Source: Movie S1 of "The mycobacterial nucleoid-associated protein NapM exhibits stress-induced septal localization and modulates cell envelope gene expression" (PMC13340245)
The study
The authors examine what NapM, a DNA-binding protein of the PadR family, does in Mycobacterium smegmatis, using a deletion mutant, overproduction, gene expression, lipid analysis and live imaging under normal growth and under antibiotic stress.

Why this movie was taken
To follow NapM in living cells exposed to ethambutol (EMB), a drug that blocks arabinosyltransferases needed to build the cell envelope. NapM is fused to mNeonGreen at its native locus, so its level is natural and the signal is weak. Cells are in an ONIX microfluidic chamber at 37°C, with no antibiotic washout; whether EMB is present from the first frame is not stated. Single panel. Colours are a false-colour table (ImageJ 'Smart' LUT) used to make the weak signal easier to see, not separate markers; no colour key is given. Arrows were added by the authors. One image every 10 min; printed clock 0 to 780 min. Scale bar 5 µm.

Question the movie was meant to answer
Where is NapM in the cells during ethambutol exposure, and does its signal or distribution change over time?

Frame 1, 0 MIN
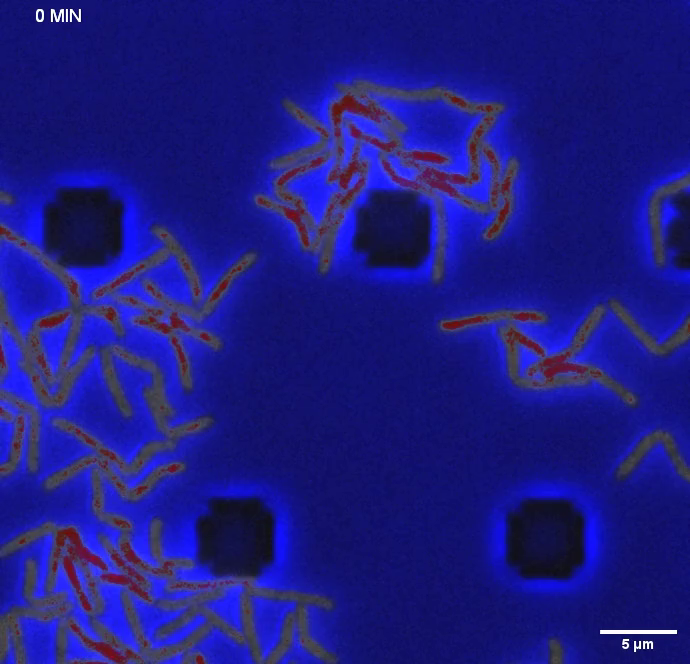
These *Mycobacterium smegmatis* cells build new envelope mainly near their poles, where arabinan chains extend the arabinogalactan that ties peptidoglycan to the outer mycolic acids. Ethambutol blocks the Emb arabinosyltransferases that make those chains, so it should weaken the wall at the growing tips. The experiment asks how NapM, a DNA-binding protein made here at its natural level as an mNeonGreen fusion, behaves under that stress. In other work NapM has been described as nucleoid-associated, so it would be expected along the chromosome rather than at the wall.

At time zero most cells are intact, slender rods, many joined end to end in V shapes and zigzags. This is the usual product of mycobacterial division, in which the mother wall snaps and the daughters stay hinged, so the microcolonies were recently growing. There is no obvious swelling or lysis; if the drug is already present, its damage is not yet visible.

NapM already differs between neighbours: some rods carry strong signal along much of their length, others scattered patches or almost none. The patches lie mostly inside the cell body, often leaving the tips weak, which fits nucleoid binding, but no DNA marker confirms it. Crowding or overlap may add to the signal in the densest clusters.

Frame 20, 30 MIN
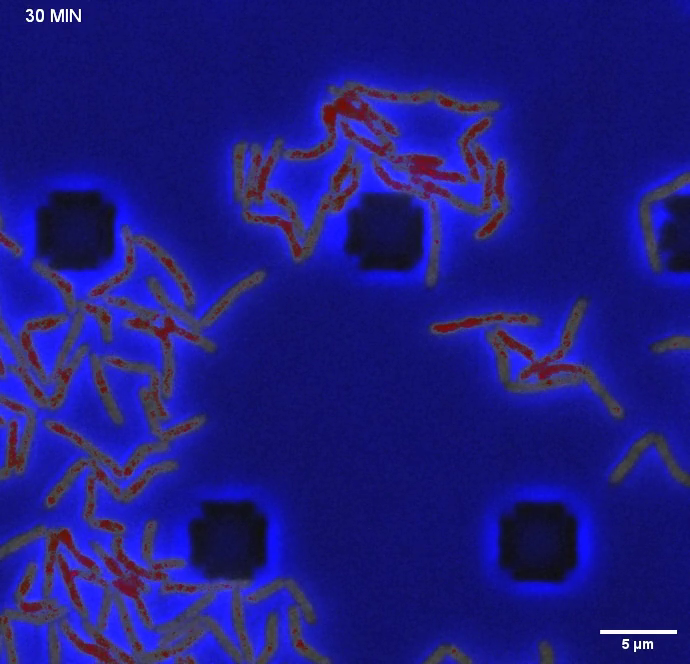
The bacteria remain intact rods over these 30 minutes, with no swelling, lysis or clear lengthening. *M. smegmatis* doubles in roughly three hours in rich medium, so so little time cannot show whether ethambutol has slowed growth.

The main change is mechanical. Loosely held cells at the edge of the upper microcolony swing into a parallel stack within 10 minutes, then pivot toward its lower arm by 20. A separate hinged pair is carried largely out of view. Medium flow, perhaps with growth pushing on the hinges, explains this better than drug damage. By 30 minutes a gap has opened at a bend in the upper chain, probably a sister junction giving way, though the cells may only have been touching.

NapM stays in patches inside the cell bodies. More rods now show speckles, including formerly faint ones beside the upper left pillar, but one nearby rod has dimmed. That mixed, modest change could be fluctuating NapM levels or slight focus differences, and is not yet a clear induction.

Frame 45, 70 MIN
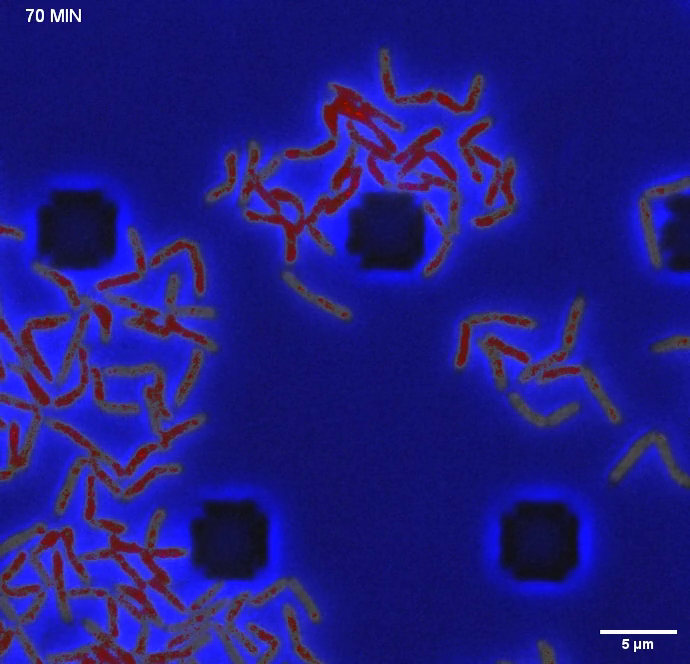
NapM now rises in much of the population, strengthening the earlier hint. Rods in the zigzag chain at the edge of the left colony go from scattered speckles to nearly continuous signal along their bodies, with many tips still weaker. The rise is gradual over the 40 minutes. Overlap cannot explain it: these rods lie apart, and two piled-up clusters stay strong after they spread out. The isolated V-shaped pair at far right stays faint, which argues against a uniform brightening of the image. More NapM per cell is the likely reading, although the false-colour table can exaggerate small rises, and without an untreated control ethambutol is not proven to be the cause.

Division is still finishing. The straight rod at the edge of the right-hand group bends sharply between 40 and 50 minutes, and others do so elsewhere, consistent with V-snapping of septated cells. These septa may have begun forming earlier, so any ethambutol has not yet stopped separation. No swelling or lysis appears.

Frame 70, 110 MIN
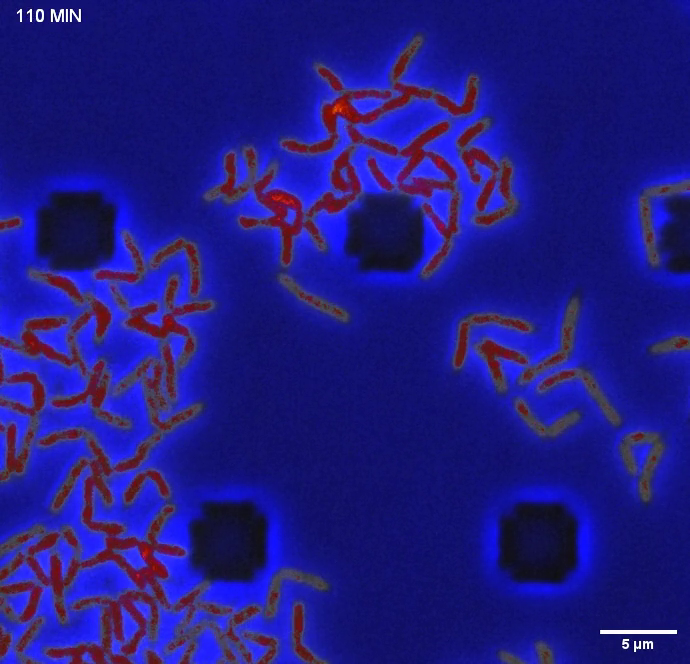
The bacteria keep dividing but barely elongate. A rod at the end of the left zigzag chain bends almost in half between 90 and 100 minutes, soon after its chain opens out, and one arm of the far-right V folds sharply in the same interval, consistent with V-snapping. Meanwhile the lone rod below the upper pillar stays about the same length over 40 minutes, when untreated growth should lengthen it visibly. In related bacteria, ethambutol blocks tip growth while septal wall synthesis continues, so this could be an early drug effect, though one rod is thin evidence.

NapM increases modestly. The formerly faint V and one pale pair in the right-hand group gain internal patches, while the bent cells beside the right pillar remain weak, so the rise is uneven between cells. The strongest new spots form where rods cross or crowd, and probably sum signal from several cells rather than mark NapM foci. No cell swells or lyses.

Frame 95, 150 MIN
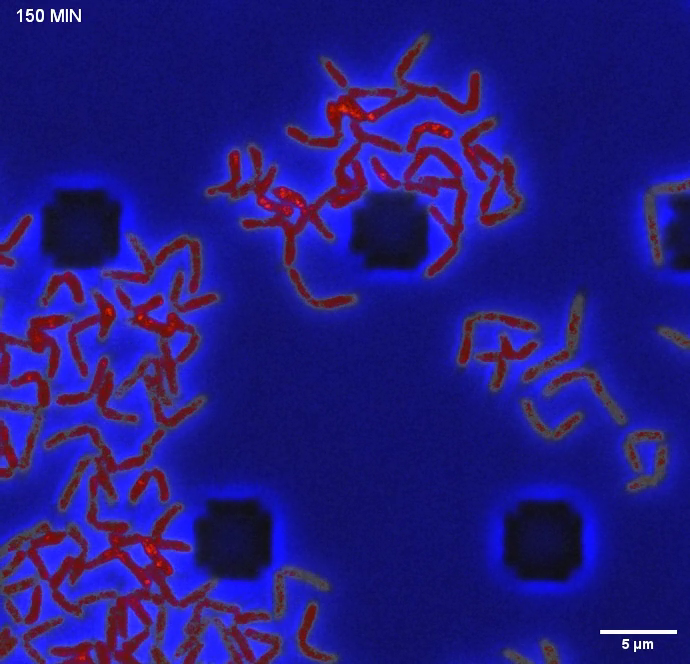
The bacteria keep completing divisions with little added length. The lone rod below the upper pillar, which had not lengthened earlier, bends sharply between 130 and 140 minutes; a rod below the upper left pillar folds by 120, and a straight one in the upper microcolony by 150. These abrupt bends fit V-snapping of septated cells. Division without matching elongation would leave shorter daughters, as expected if ethambutol hits polar growth before septation, though without an untreated control this stays tentative.

NapM rises further: the lone rod goes from speckles to nearly continuous signal, and many rods in the two larger colonies fill in. The right-hand group stays paler, so cells still differ. Bright spots now also appear inside uncrowded cells, such as the arched pair near the lower left pillar, so overlap no longer explains all of them, as I suggested earlier. They may be NapM concentrated on compact parts of the nucleoid, or small differences exaggerated by the colour table. No lysis is visible.

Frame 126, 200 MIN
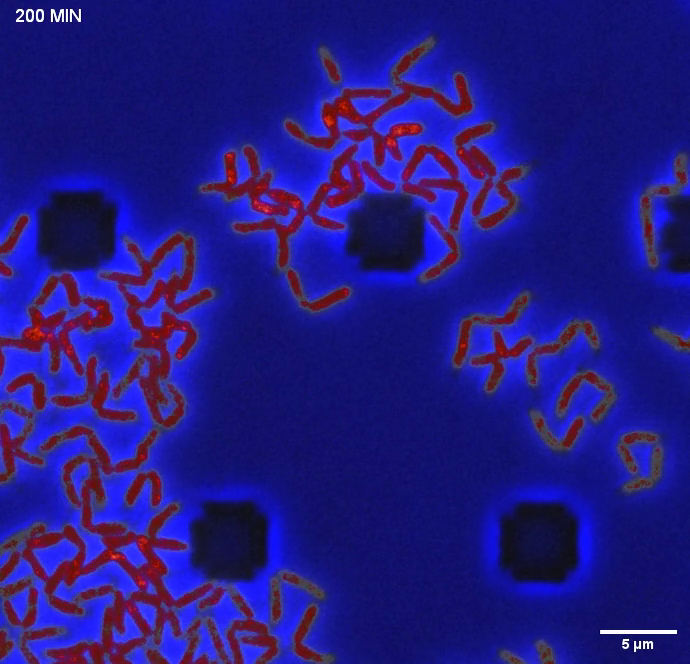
The bacteria go on separating daughters while adding almost no length. In the right-hand group an upright rod folds between 150 and 160 minutes and a straight arm folds back by 170; in the left colony an edge rod curls into a loop and another bends between 190 and 200. Each jump fits V-snapping, and many segments are now only about 2 µm long. The colonies barely spread outward, although 50 minutes is over a quarter of a normal doubling. This strengthens the case that tip growth is blocked while septation continues, probably finishing divisions already committed.

NapM now rises in the paler right-hand group too, where several speckled cells fill in, but the ring-shaped set at its far end lags. The bright spots in the arched pair near the lower left pillar shift or vanish between images, so my suggestion of NapM concentrated on compact nucleoid is weakened; mobile protein or noise crossing a colour step fits as well. No lysis is visible.

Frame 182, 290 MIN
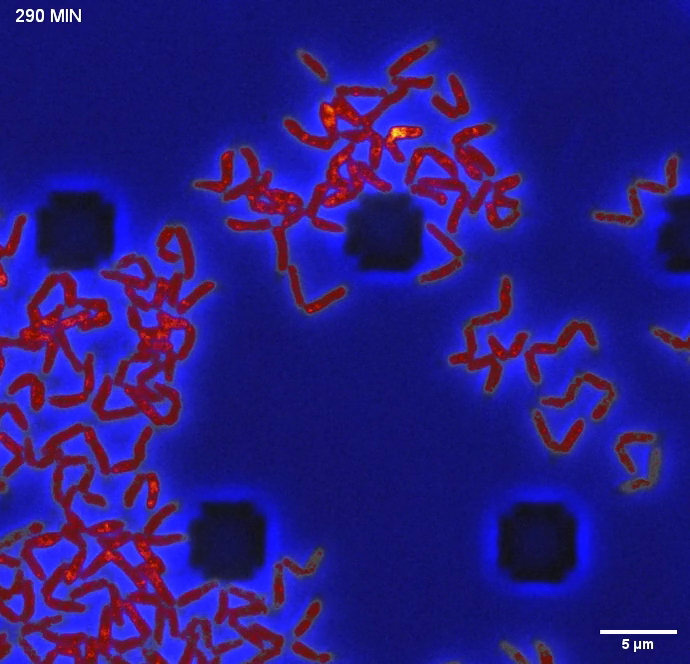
NapM keeps rising, and the cells that lagged now largely catch up: the right-hand group fills from speckles to nearly continuous signal by about 240 minutes. Cells still differ strongly. One short cell in the upper microcolony brightens sharply by 230 to 240 minutes and stays far above its neighbours, too persistent for flicker. It may have accumulated more NapM, though overlap or stress autofluorescence is possible.

In the far ring-shaped set, two arms fill in while their neighbour stays faint, with only scattered patches that come and go through 290 minutes. That cell has kept some signal, so it is a cell whose NapM fails to rise rather than one that has clearly leaked or died; slower expression is the simplest guess.

Separation continues without colony expansion. The straight arm of the bent pair beside the right-hand pillar snaps between 200 and 210 minutes, turning the pair into a zigzag, an arm of the right-hand group folds outward by 220, and the arched cells right of the lower left pillar refold between 260 and 270. Ninety minutes of such little spread further supports blocked tip growth, with V-snapping continuing.

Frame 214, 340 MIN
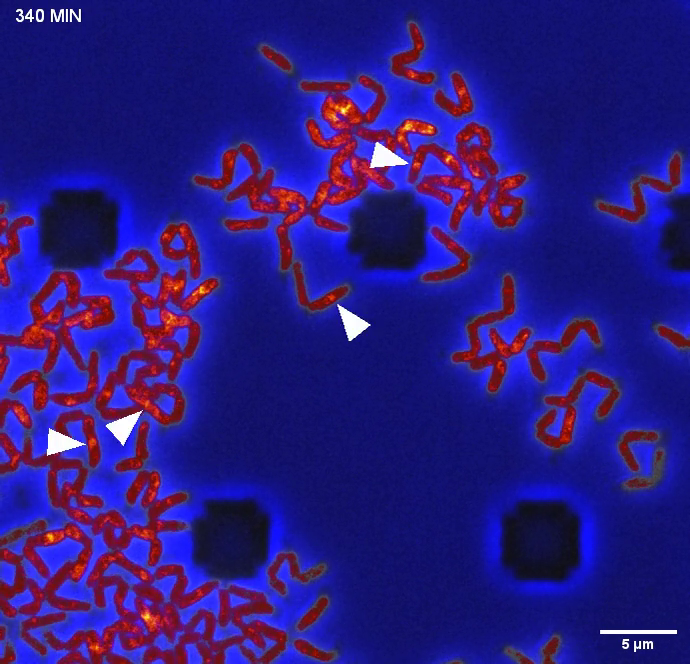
NapM is now concentrating into discrete bright spots inside individual bacteria, on top of its continuing overall rise. In the lower left colony, one bent cell holds a spot near the same end from 300 to 340 minutes. The lone rod below the upper pillar and an upright rod in the left colony show spots by 340, where the authors' arrows point. Those two cells are uncrowded, so overlap cannot explain them. The 40-minute persistence also corrects my leaning toward mobile protein or noise, at least for that cell. The spots could be NapM on compacted chromosome or protein clusters, including at a forming septum; without a DNA or septum marker I cannot choose.

Daughters also come apart. A long zigzag in the left colony splits into two hooked pieces by 310 minutes, and the top chain of the upper colony breaks and refolds by 330, probably as hinges between sisters give way. The colonies still barely spread. The faint cell in the far ring keeps only a few patches while its sisters fill in, so NapM accumulation is still uneven even within one small family.

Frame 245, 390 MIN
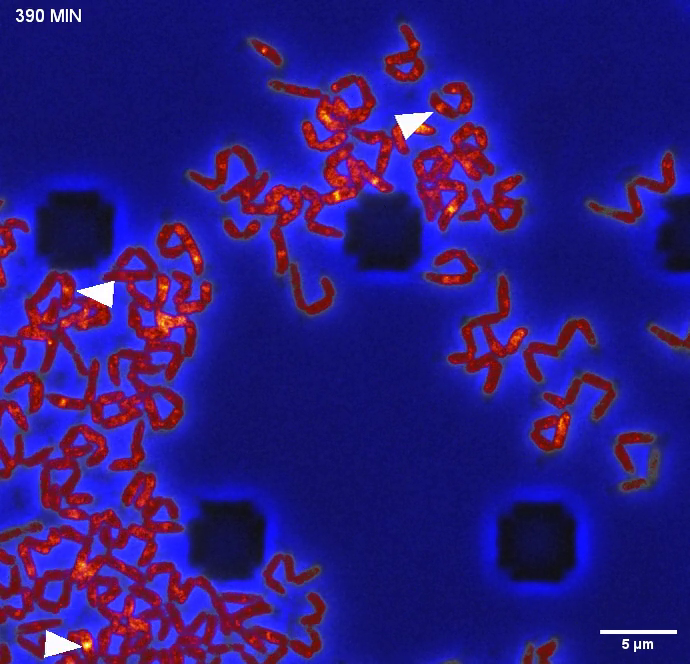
NapM spots now look tied to division. In the lone V below the upper pillar, one arm holds a spot near its middle until 370 minutes; by 380 that arm has bent there and the spot is gone. The bent cell right of the same pillar does the same, with a marked spot from 350 to 370 and a fold at that place by 380. So does an arm of the V on the upper colony's top right edge, its spot lasting from 350 to 380 and vanishing as the arm folds by 390. The previously marked upright rod in the left colony also folds, by 360. NapM probably gathers at midcell shortly before V-snapping. In the authors' companion movie of cells overproducing NapM, the same event appears as a thin band across the cell before it snaps, which favours NapM at the septum over NapM on bulk DNA, although DNA close to the septum is not excluded. A short rod left of the upper pillar folds with only small, shifting speckles beforehand, so the link is not universal, or ten-minute imaging misses some.

The lone V arose from a snap near 140 minutes, so its new split weakens my idea that cells only finish divisions already committed; new septa probably still form. The colonies barely spread, which fits division without tip growth.

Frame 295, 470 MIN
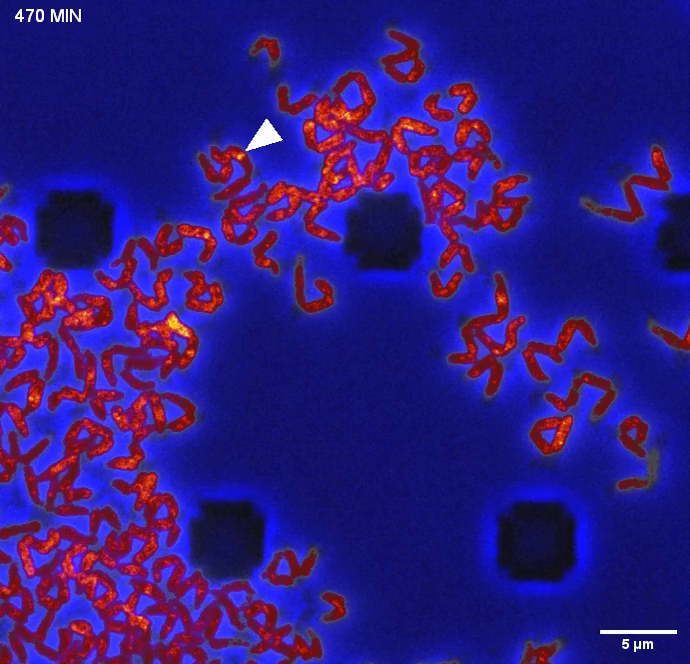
The link between NapM spots and division strengthens. The isolated rod above the upper colony carries a spot near its middle at 390 minutes and has bent there by 400, as has the marked rod left of the upper pillar, whose spot stood from 370 to 390. The top arm of the far ring-shaped set has a spot at 400 and has folded into a ring by 410. In the left arm of the upper colony the signal sharpens at 410 into a bar across the cell, and the cell folds there by 420. The bent cell right of the upper pillar shows a spot or bar in its second arm from 410 to 430 and snaps there by 440, and the V at the upper colony's top right edge, bright to 430, opens by 440. In both of these sets the first arm had folded 50 to 60 minutes earlier, consistent with asynchronous sister division. A bar across the cell at the later fold suits NapM at a closing septum better than NapM spread on the chromosome.

The rule is not universal: a rod at the top folds by 420 without a clear spot, while a bright arm in the right-hand group stays bright without bending, and the lone set below the pillar keeps its shape. Overall NapM remains high. The faint cell of the far ring loses most of its last patches by 470, and little colony spread still fits blocked tip growth.

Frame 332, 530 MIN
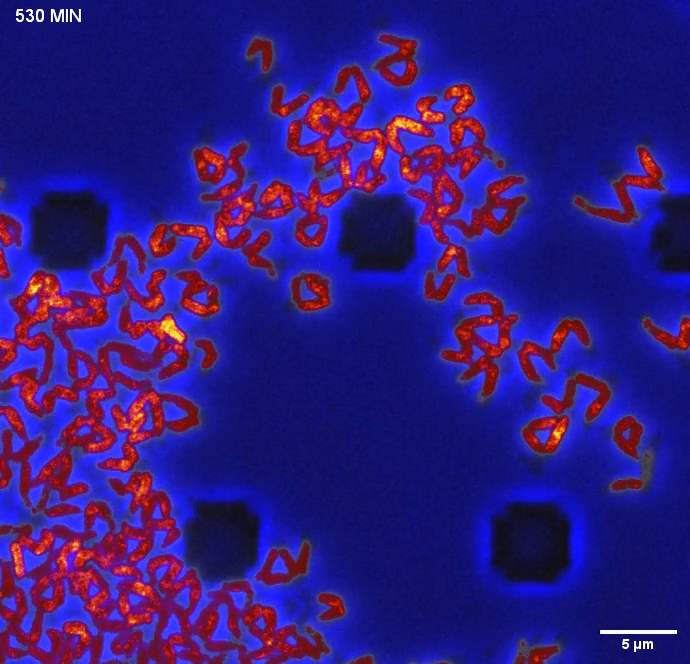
NapM again gathers into a spot before several divisions. In the left arm of the upper colony, the bent cell with a spot at 470 minutes has opened into two pieces by 480. The straight upper arm of the right-hand group holds a spot from 490 and has folded there by 520. In the lone set below the upper pillar, the upright arm shows a faint spot at 480, is still straight at 490, and folds by 500, closing the set into a ring by 520. Its sister arm folded by 380, so the two daughters divided about two hours apart.

The order fits NapM at a closing septum, though DNA beside it remains possible. A spot does not time the snap precisely: the marked bright arm farther along the right-hand group only brightens, unbent through 530. A tail left of the upper pillar curls into a ring by 510 after only a diffuse bright patch.

Overall NapM stays high but some cells now lose it. At the upper colony's right flank a cell end turns pale by 480 to 490, leaving one bright bead, and the faint cell of the far ring is almost even and pale by 510. Leakage of contents is plausible, but neither can be called dead without a viability marker. Colonies scarcely spread, so division still outpaces elongation.

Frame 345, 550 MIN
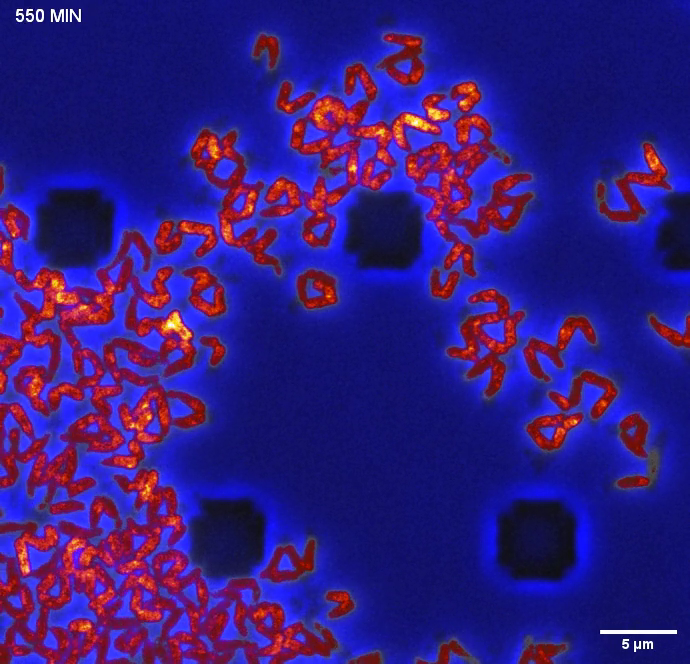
NapM's link to division gains its clearest delayed case: the marked bright arm of the right-hand group, still straight at 530 minutes, has kinked by 540, and its intense signal has fallen. By 550 a short piece angles outward from the cell ring. NapM can therefore stay concentrated for an hour or more before the wall snaps, as expected if it gathers at a slowly maturing septum, though DNA beside the septum remains possible. The zigzag beside the right-hand pillar breaks the rule: its long lower arm is straight at 540 and sharply folded by 550 without a preceding spot at the fold.

In the left colony, the bright knot below the upper left pillar opens into a chain by 540, so part of its brightness probably came from overlap. The brightest site near the colony edge stays strong but becomes angular by 550, perhaps another fold. The pale cells have not recovered, and the colonies still hardly spread, so division continues with little elongation.

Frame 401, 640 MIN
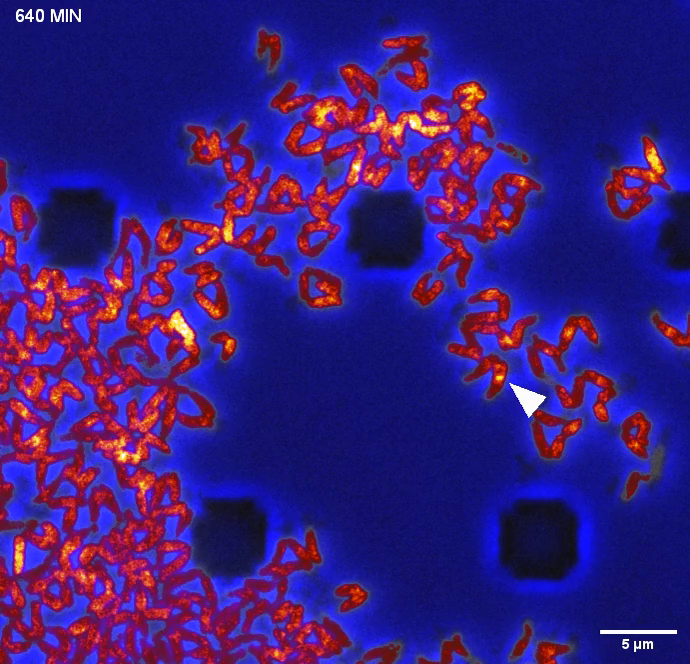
NapM is accumulating in some cells to a higher level than before, while a few others lose it. The upright arm of the zigzag beside the right-hand pillar brightens strongly by 610 minutes and is still straight at 640, so this high signal does not yet mark a completed snap. Its middle arm carries a spot at 570 to 590 and folds by 600, and the lower arms close into a ring by 610.

Two more cells follow the same order. In the right-hand group, the arm with the marked spot at 560 has kinked by 570. The short rod beside the pale far cell is bright toward one end from 550 to 570 and folds there by 580. NapM concentrating where a cell is about to divide is therefore common, though not seen in every fold. The arched chain of the right-hand group holds a new marked spot from 600 to 640 without bending.

The brightest edge site in the left colony stays intense and straightens again by 590, so my suggested fold there was probably a shift or overlap. In the topmost set a short piece turns pale from about 560, and curved cells below the bright edge site become patchy and partly pale by 640. Envelope failure with leakage is plausible, but death is unproven without a viability marker. Colonies still barely spread, so elongation remains poor.

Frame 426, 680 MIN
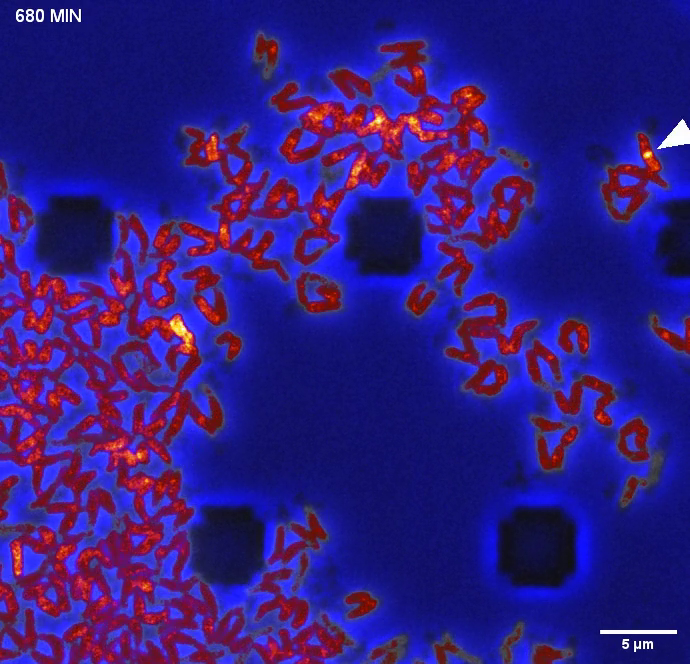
The bacteria keep folding and parting at their hinges with little elongation. In the right-hand group, the arm with the marked spot at 640 minutes has folded by 660, closing its cells into a small ring. Its arched neighbour, which had carried a marked spot since 600, closes into a hook by 650 as that arm bends. Both fit NapM gathering near midcell before V-snapping. New spots now mark both arms of a narrow V in the same group, at 650 and 670, and the lower arm of a loop at the left colony's edge at 670; none of these has folded there yet. That loop opens into a V by 660, probably a sister contact giving way rather than new division.

NapM stays high through 670 minutes, then appears to fall almost everywhere at 680, including in well-separated cells. A genuine loss of NapM should not be so synchronous, and the field shifts in the same image, so a focus or illumination change is the likelier cause. The upright arm beside the right-hand pillar still holds a spot near its middle and remains straight, making it a candidate for the next snap. The far pale cell has not recovered; newly pale edges at 680 cannot be taken as leakage or death.

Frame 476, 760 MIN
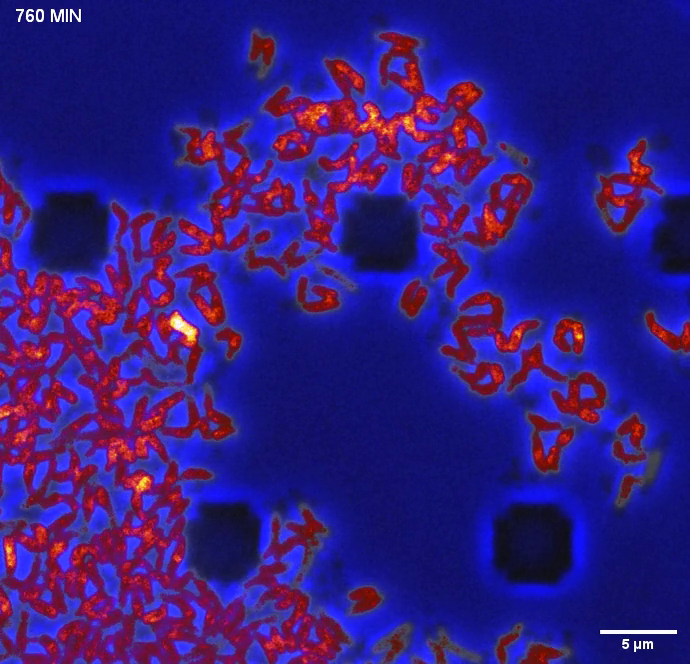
NapM again marks coming divisions. The upright arm beside the right-hand pillar, my candidate for the next snap, keeps its spot to 700 minutes and has bent there by 710, with the spot weakened. The V at the left colony's edge, marked in one arm at 670, has folded there into a small hook by 700, and the narrow V of the right-hand group, marked in both arms, opens and refolds between 690 and 700. In the same group a hooked cell builds a spot from about 700 that is still bright at 760, without a clear new fold. Another chain there closes into a ring by 740, so hinge movements remain mixed with division. Elongation is still scant.

More bacteria lose signal. The curved cells below the brightest edge site of the left colony, already patchy, are pale along much of their length by 720. Below the upper pillar one segment of the ring fades and swings free as a pale, speckled rod by 740. Leakage through weakened envelopes is plausible, but death is unproven.

The drop at 680 has not reversed, although the field has returned to its earlier position, so it was not a one-image lapse. A lasting focus or illumination change remains likely, though a real decline in NapM is possible.

